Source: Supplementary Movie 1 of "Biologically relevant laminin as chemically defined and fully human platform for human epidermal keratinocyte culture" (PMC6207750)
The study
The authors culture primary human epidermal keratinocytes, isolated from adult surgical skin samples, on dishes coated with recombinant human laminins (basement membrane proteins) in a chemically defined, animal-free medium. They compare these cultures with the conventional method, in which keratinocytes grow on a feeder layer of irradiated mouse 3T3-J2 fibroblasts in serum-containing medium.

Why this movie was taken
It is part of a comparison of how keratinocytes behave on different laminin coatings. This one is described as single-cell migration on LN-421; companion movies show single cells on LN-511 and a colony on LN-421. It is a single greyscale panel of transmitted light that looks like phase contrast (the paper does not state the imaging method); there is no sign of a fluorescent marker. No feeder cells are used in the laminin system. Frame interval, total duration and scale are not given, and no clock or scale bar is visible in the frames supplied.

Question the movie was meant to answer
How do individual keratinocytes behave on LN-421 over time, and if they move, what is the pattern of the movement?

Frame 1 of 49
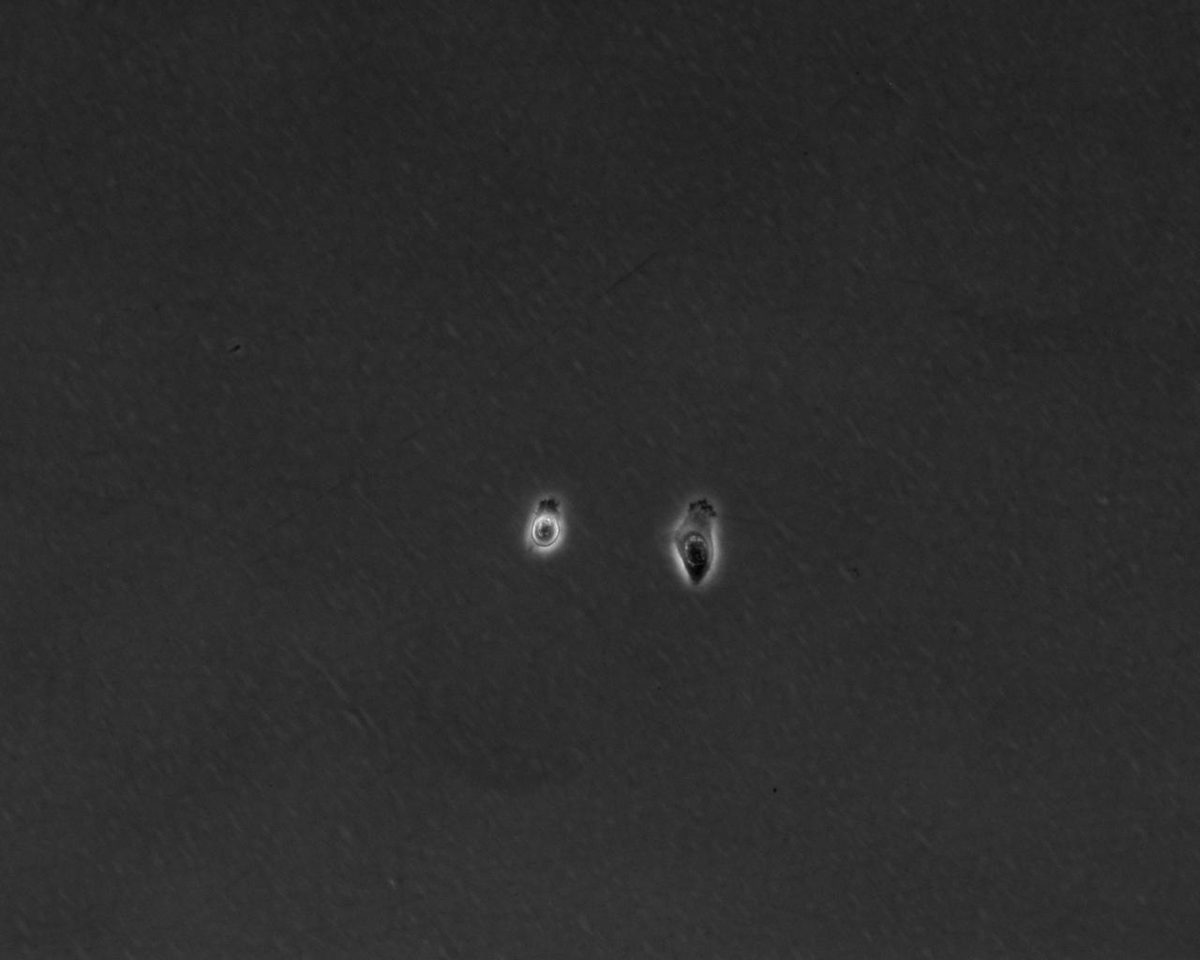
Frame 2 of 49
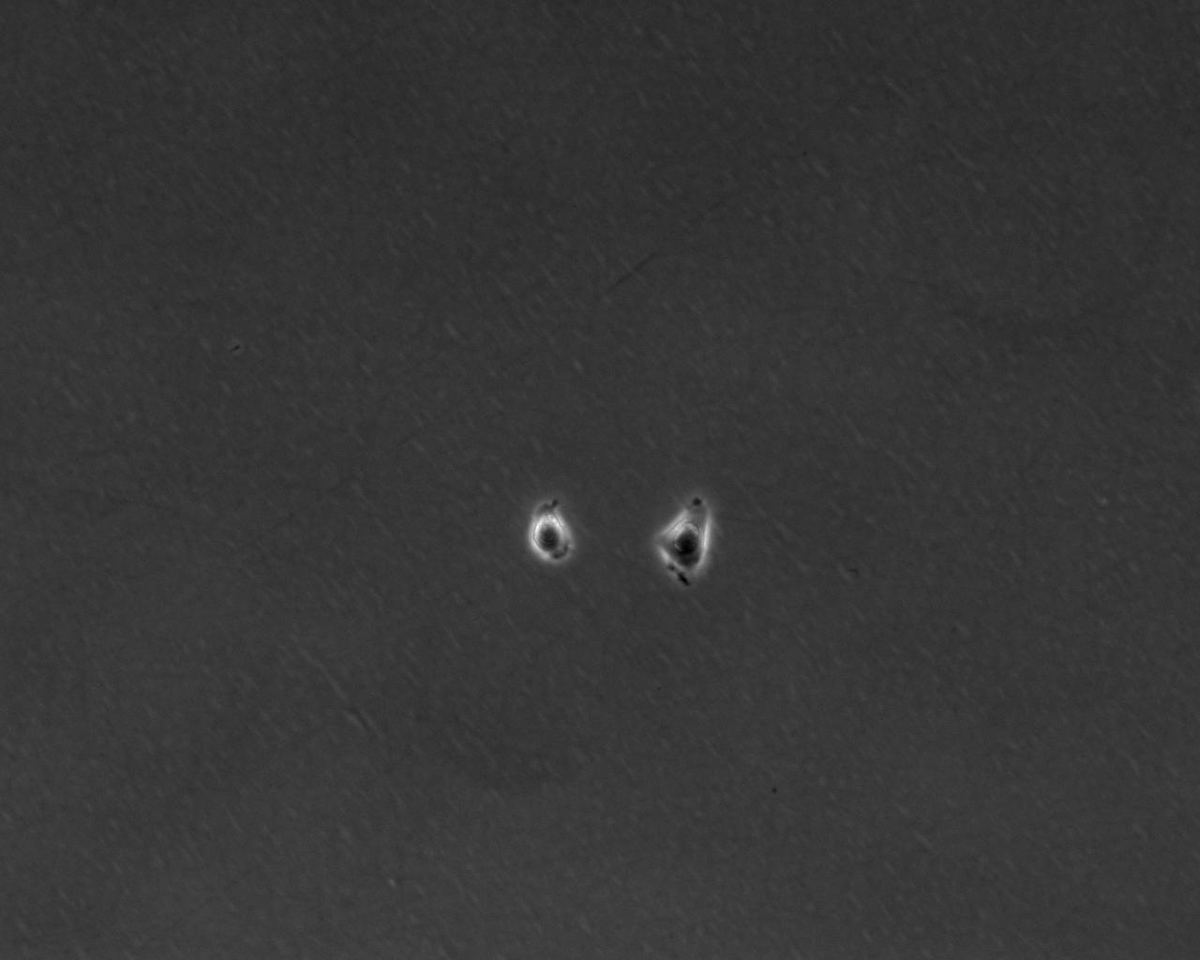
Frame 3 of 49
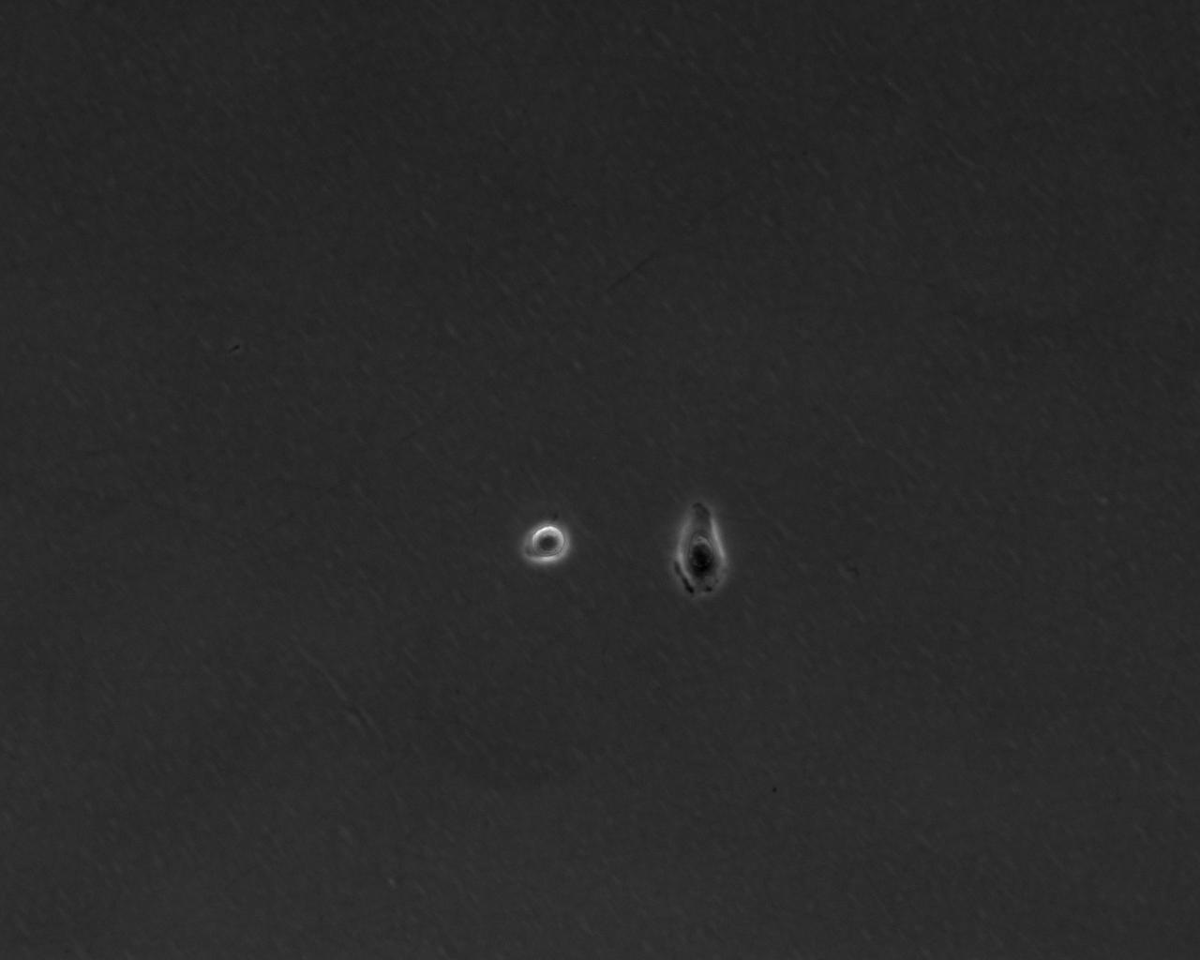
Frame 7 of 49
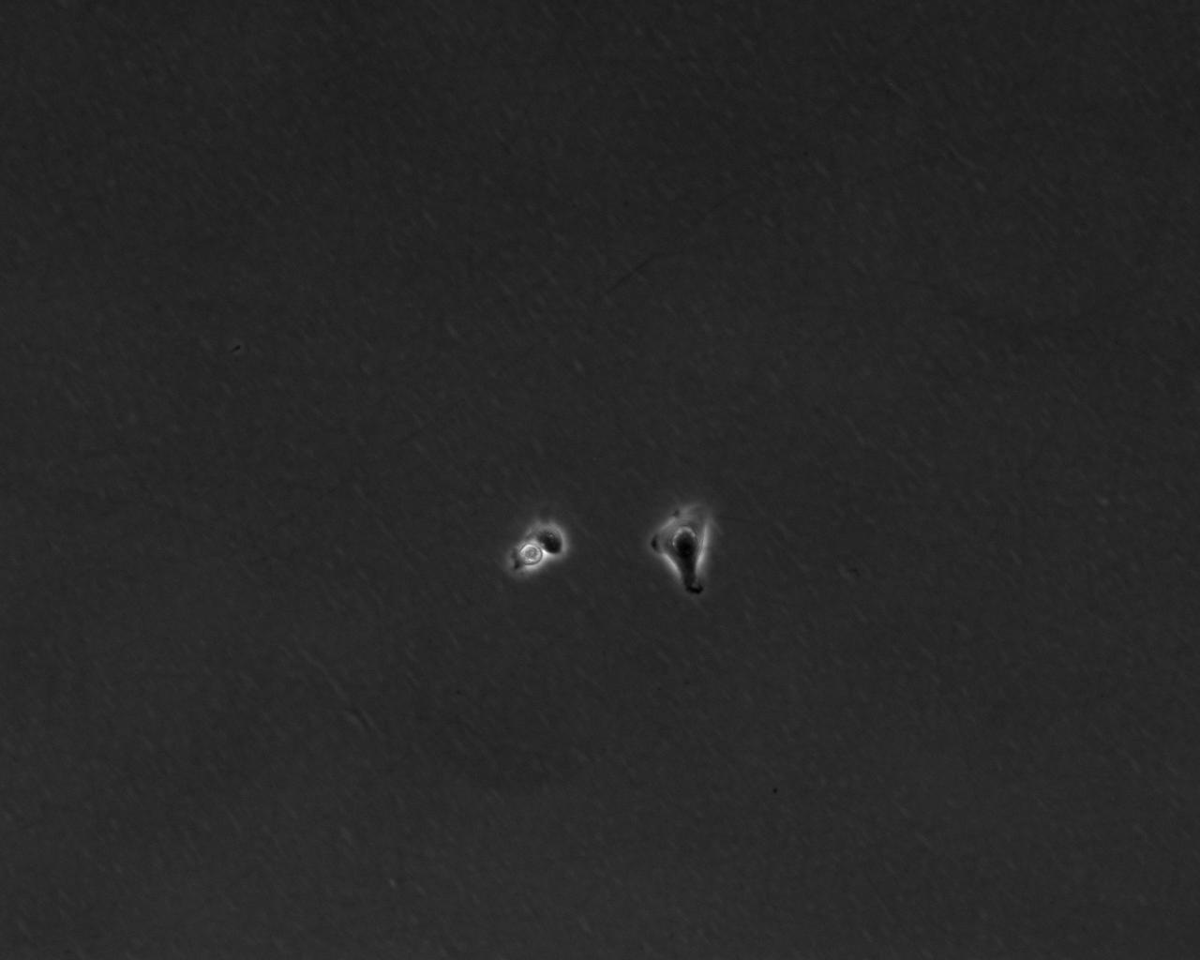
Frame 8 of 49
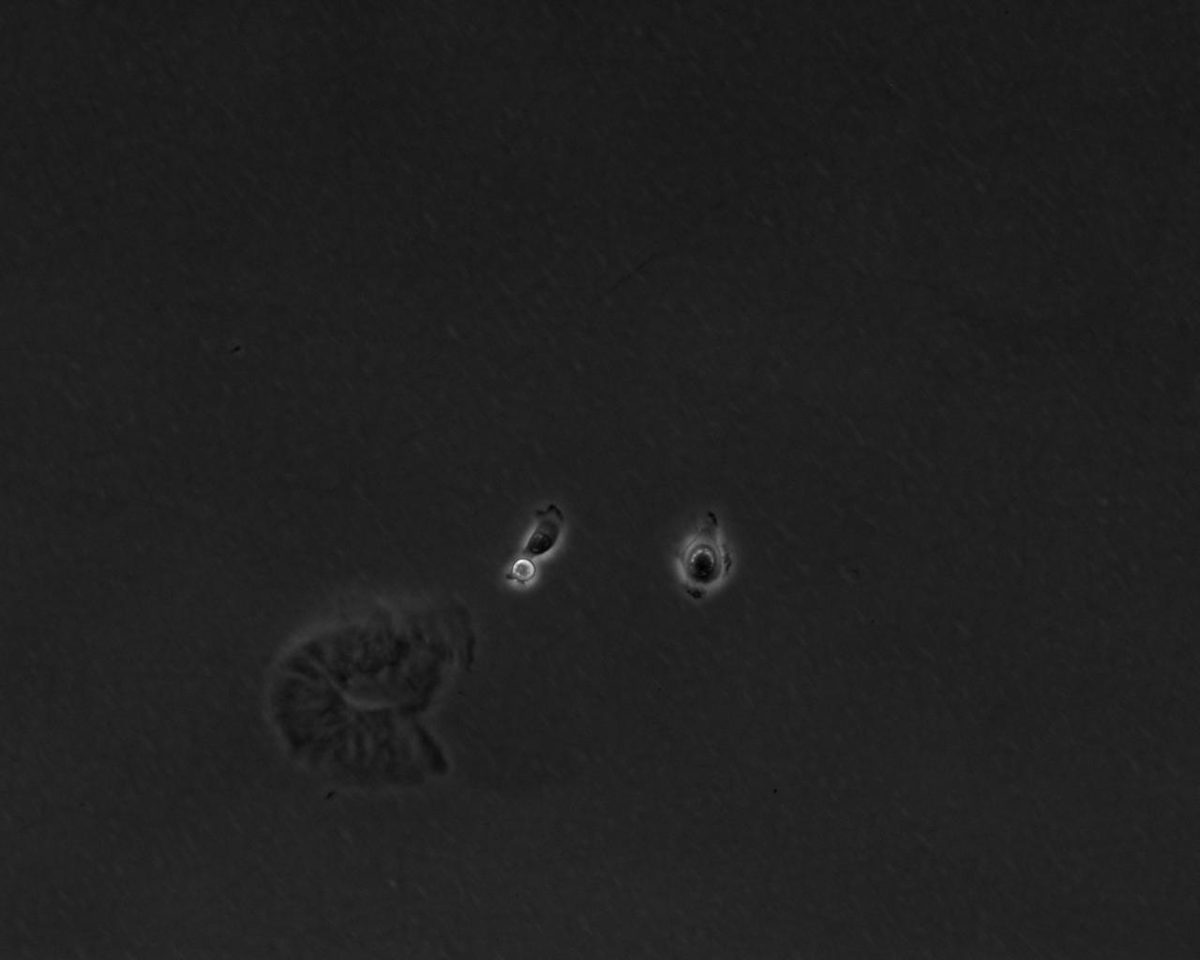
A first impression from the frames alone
Single cell keeps making fronts around an almost stationary nucleus. Seen: ruffles appear at most positions around the perimeter, often fully replaced within one interval, while the nucleus moves only a fraction of a cell length. The protrusive machinery is therefore active, but protrusion is not converted into travel. Inference: either independent fronts compete at random, or the polarity axis turns steadily and the cell spins in place. The single-cell state excludes a neighbour's contact as the cause. The companion LN-511 cells, as described in my summary, travel nearly straight, so the isoform may affect how long a front lasts rather than whether one forms.

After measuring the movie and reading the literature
Skin cell probes all around but stays put
In this film one lone human skin cell on one laminin coating pushes out edges in changing directions but ends where it began, whereas single cells filmed on another laminin cross the field in nearly straight lines.

A keratinocyte that is to travel must choose a front and keep it. The one LN-421 cell that stays single in this movie does not travel. Over frames 1-16, before it rounds for division, ruffles appear at its edge at changing sites, yet after an 11 px late stage drift is removed its nucleus ends 3.6 px from its start (1.7 px by hand) in a cell about 71 px across. The observation is confirmed, in 1 of 1 cell.

How far the front jumps is less secure. One detector gives a median of 108 degrees per frame with mixed sign and 9 of 13 changes above 90. A second gives 113 degrees at a strict threshold but 46 and 20 at looser ones, where it probably picks up the dark cell body. What the eye sees in the crops stands; the exact figure does not.

The reader offered two mechanisms. Steady spinning is not supported: no constant rate fits (p=0.32) and opposed fronts coexist in five frames, but fast or uneven rotation would be hidden by the sampling. Free random competition is incomplete: steps of this size in random directions would carry the cell about 50 px, and 0 of 10,000 surrogates stayed as compact, though localisation noise flatters that test. Either something holds the body, or fronts never pull on it; front position barely predicts the next step. Anchoring is inference. Transcripts for laminin-332 chains and main integrins look alike on both laminins, which does not favour an explanation special to LN-421.

On LN-511, 6 of 6 moving tracks cover 51-124 px per frame at straightness 0.95-1.00. The idea that LN-511 fronts last longer could not be shown: the same detector lost its contrast with threshold and did not isolate the LN-511 leading edge. One field per coating cannot make the isoform the cause.

The paper states the contrast in words, as rotational against directed motion, and a reviewer wrote that LN-421 cells 'only rotate'. I found no measurement in text, Figs 1-3 or supplements. Related biology is in print: unstable lamellipodia with lost direction without collagen XVII, migration suppressed on deposited laminin-332, epithelial cells held by their footprint. What remains is one cell for which 'rotational' is not supported at this sampling. Minute-scale imaging of many singles on both laminins, with an actin marker and laminin-332 staining, would decide.

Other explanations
1. Steady spinning of the polarity axis (reader's second option; the paper's word 'rotational'). For: fronts visit most sectors and the long axis turns. Against: mixed signs, no rate fits (p=0.32, 14-15 angles, one detector), opposed fronts coexist in frames 2, 7, 8, 10, 11. Not excluded: fast or uneven rotation would be aliased. 25%.
2. Free random front competition (reader's first option). For: angles look random. Against: no diffusion (0 of 10,000 surrogates as compact). It survives if fronts live far less than one frame and exert no net pull. 15%.
3. Weak grip on LN-421, so fronts slip. For: nothing direct. Against: the cell spreads, divides and stays attached. Not separable from anchoring without traction or adhesion imaging. 30%, overlapping the best explanation.
4. Pre-mitotic or cell-specific state: it rounds at frame 17. Against: already stationary 16 frames earlier, both groups stay put afterwards (2 of 2), and an LN-511 cell still moves 75-81 px/frame in the intervals before rounding. With n=1 a cell-specific state stays possible. 15%.
5. Artefact of drift, focus or brightness: drift removed, local background normalised, ruffles visible by eye. 2% for the stationary cell; higher for the exact angle statistics, which depend on the detector.
6. Laminin isoform as cause: one field per coating, no stated replicate, interval, donor or passage for the movies. Compatible, not shown.

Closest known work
Nearest: PMC6207750, the source (opened): the same contrast in words, as rotation. Left as new: in the one single LN-421 cell, net travel is measured as near zero and steady rotation is not supported at this sampling.
PMC3914815 (opened): Col17a1-null mouse keratinocytes form multiple unstable lamellipodia, raised Rac1, less directed motility. Same: many unstable fronts without directionality. Differs: genetic cause, and those cells move faster.
PMC3341393 (opened): deposited LN-332 matrix holds human keratinocytes and suppresses migration relative to purified LN-332. Differs: no LN-421 or front dynamics in the passages read.
PMC8257581 (opened): isolated MDCK and Caco2 cells confined by their own footprint; static spreading cells with active poles at both ends. Differs: fibronectin, other cells, slowly growing domain.
PMC6904747 (opened): colony motion of keratinocyte stem cells; cites papers on paired-keratinocyte rotation and on motion and stemness that I could not open.
PMC9943890 (not opened, abstract): collective rotation of T84 colonies; multicellular.

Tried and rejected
Same ruffle detector on LN-421 and LN-511: strict threshold 113 degrees (5 of 7 above 90) against 8 degrees (3 of 16); middle 46 (4 of 15) against 24 (7 of 29); loose 20 (0 of 15) against 19 (2 of 33). The difference vanishes as the threshold loosens, and on LN-511 the detector does not find the leading edge, so the claim of longer fronts on LN-511 is dropped. Axis stability: 48 degrees on LN-421 against 27 on LN-511 (21 of 33 above 20), weaker than expected for stable LN-511 shapes; halo masks blur the axis. An earlier version of this test returned no output.
Nucleus-to-centroid axis for spinning: shading bias. Drift against frame 1: unreliable after the texture changed, replaced by consecutive frames. Front position against next nuclear step: mean cosine 0.20 in 14 steps, so no clear pull toward the front. Isolated objects near the LN-421 colony: cannot be told from debris. Saturating visited area (4,036 to 6,451 px2): any stationary fluctuation saturates, so no evidence of a boundary.

